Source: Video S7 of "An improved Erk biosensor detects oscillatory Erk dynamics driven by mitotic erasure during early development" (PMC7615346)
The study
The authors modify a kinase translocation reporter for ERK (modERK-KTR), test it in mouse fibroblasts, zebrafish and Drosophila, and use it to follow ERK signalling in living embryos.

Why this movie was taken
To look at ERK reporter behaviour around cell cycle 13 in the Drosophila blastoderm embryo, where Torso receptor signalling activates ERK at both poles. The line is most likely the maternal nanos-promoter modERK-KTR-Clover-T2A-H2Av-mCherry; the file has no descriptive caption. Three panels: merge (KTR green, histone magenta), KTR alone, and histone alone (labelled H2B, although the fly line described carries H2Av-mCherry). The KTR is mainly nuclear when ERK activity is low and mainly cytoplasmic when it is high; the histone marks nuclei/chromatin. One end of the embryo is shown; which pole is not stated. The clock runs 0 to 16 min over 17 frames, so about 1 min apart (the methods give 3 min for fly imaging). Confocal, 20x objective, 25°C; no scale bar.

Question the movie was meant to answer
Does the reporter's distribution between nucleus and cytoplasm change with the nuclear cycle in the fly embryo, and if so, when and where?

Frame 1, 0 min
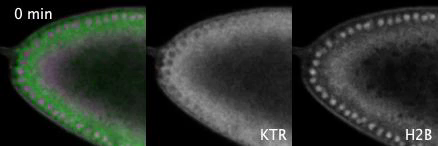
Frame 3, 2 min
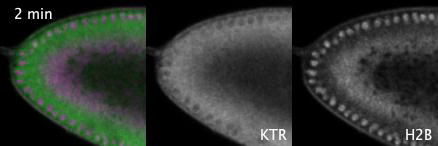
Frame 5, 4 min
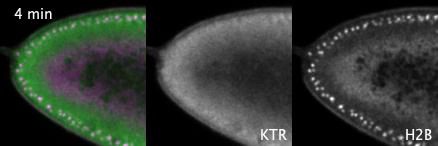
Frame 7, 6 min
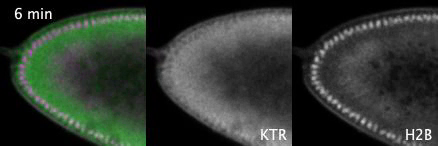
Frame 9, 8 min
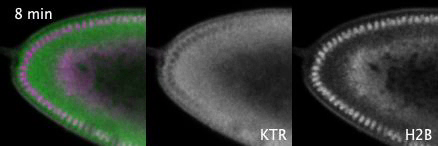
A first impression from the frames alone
Nuclei refill with KTR before their chromatin visibly condenses, as if ERK is switched off on entry to mitosis. Seen: at 1 min near-tip nuclei exclude KTR sharply. At 2 min those on the upper flank beside the tip have almost filled while their histone bodies are still round and no brighter; condensed bars appear only at 3 min. Known: fly blastoderm nuclear envelopes open only partly and late in mitosis. Inference: if the envelope is still closed, the refill means less export, so ERK activity on the sensor may fall before envelope opening. Early pore leakage is the main rival, and 1 min sampling cannot order refill and leakage.

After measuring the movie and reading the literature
ERK sensor re-enters fly nuclei entering mitosis
In one fly embryo, about six nuclei near one pole fill with an ERK sensor one frame before their chromosomes form bars, but they are already compacting; the paper reports this as ERK switching off at mitosis, and this movie cannot rule out that the nuclear envelope has simply begun to leak.

The decisive tests, an inert permeability marker, a mutant sensor or P-ERK staining in dividing fly nuclei, cannot be run from this movie. The one test that can, whether the sensor returns before chromatin compacts, came out against the claim.

Before cycle 13 mitosis, nuclei near one pole of this single embryo exclude the ERK sensor. Between frames 2 and 3, 6 of 27 matched nuclei gain more than 0.15 in nuclear-to-cytoplasmic ratio and none loses that much; the preceding quiet interval gives 2 of 26 up and 1 down, and the next 21 of 25 up. Two of six nuclei under a stricter crossing rule lie within noise. Sixteen nuclei in the same images do not change. So the refill is real, modest in number, and on the upper flank; the extreme tip and lower flank come later.

The filled nuclei are still round, as the reader saw, but not unchanged. The six upper-flank nuclei, picked by position, become x1.25 brighter and x0.66 the area, against x1.01 and x1.00 in 21 others, with total histone signal unchanged. Condensation has begun. Against that link, size and fill do not correlate across all nuclei of frame 3, and two of the six selected by fill show no compaction. The clock is probably wrong too: Figure S6A and Video S5 show the same stages at 3-min steps, whereas labelled tubulin floods a fly nucleus in 20 s at envelope opening.

The cause is untested in the fly. The ratio stops at about 1.0, as leakage predicts, and exceeds it only with the bars, where enrichment in the spindle region is likely. In zebrafish the authors have good evidence for real ERK loss: P-Erk falls in prophase and mutant sensors stay put until the last minute, and the cell in Video S6 overshoots to 1.39 before condensing. I therefore put some ERK contribution in the fly at about even odds, by analogy.

None of this is new. The paper names it 'mitotic erasure', cites this movie for the fly, and Figure S6A marks the first two nuclei filled while round. Figures 5 and S3 show no mitotic time course. An earlier zebrafish paper already warned of membrane breakdown as the rival. What remains is a caution: the fly panel alone does not separate signalling loss from an opening envelope.

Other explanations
1. Envelope or pore opening alone, ERK on the sensor unchanged (about 42%, raised after). FOR: plateau near 1.0, simultaneous compaction, fast opening in this embryo type; the zebrafish EEE sensor also shifts in the last minute, which the authors attribute to leakage; S5 mid-embryo nuclei, where ERK is low, also rise around mitosis (0.97 to 1.12, noisy). AGAINST: zebrafish P-Erk loss and mutant sensors only.
2. Spindle-region enrichment for frame 4 only (about 70% for that frame): KTR 1.15-1.23, lateral profile broader than chromatin; the spindle matrix concentrates free tubulin and cell-cycle proteins (PMC6261614). Does not explain frame 3.
3. Histone bleed-through (under 5% for frame 3): interphase nuclei are histone-bright and KTR-dark. The KTR-histone correlation of 0.70 in frame 4 leaves a small contribution there possible.
4. Display, focus or noise (under 5% for the group, but 2 of the 6 threshold-crossing nuclei are within noise): 16 nuclei are unchanged in the same frame.

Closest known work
Nearest: PMC7615346 (source, opened): same line, this movie and Figure S6A, same claim. Left as new: only the nucleus-by-nucleus count and the finding that fill and compaction coincide at this sampling, plus the doubtful clock.
PMC6170801 (opened at passages): original ERK-KTR moves to the nucleus right before cytokinesis in zebrafish skin cells, read as low Erk; different animal, Cdk1-sensitive sensor.
PMC8175085 (opened at passages): endothelial KTR nuclear-enriched during division, with the warning that it 'may reflect nuclear membrane breakdown rather than altered cellular signalling'; the same rival, zebrafish.
PMC4331435 (opened at passages): labelled tubulin enters the cycle 11 fly nucleus within 20 s; no ERK reporter.
PMC6261614 (opened at passages): fly spindle matrix concentrates Cyclin B, Polo, Ran and free tubulin; no ERK.
PMC12356409 (opened at passages): Torso, dpERK and miniCic per nuclear cycle; embryos in mitosis excluded from dpERK measurement.
PMC3352094 (search result only): Spc105 is imported in early prophase; a lead, not a test.

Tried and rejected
First segmentation mixed in vitelline-edge spots; replaced by a depth-limited one. Across all 28 nuclei of frame 3, N/C does not correlate with area (rho -0.27, p=0.16), histone peak (rho -0.09, p=0.65) or eccentricity: against a simple compaction link across nuclei, since static size varies with the section; the paired change over time is the better test, but its region was not blind. Selecting by fill gave non-significant compaction and 2 of 6 with none. Template matching S7 to S5 gave 0.50-0.77, drifting over frames: same embryo not established, only a similar pixel scale. S5 mid-embryo control noisy, with edge detections and widths at the measuring limit. That S6A is the same embryo as S7 is by eye and by the paper's pairing only. Searches for fly P-ERK at blastoderm mitosis, or a fly KTR with a permeability marker, found none in the openly licensed set; not proof of absence.

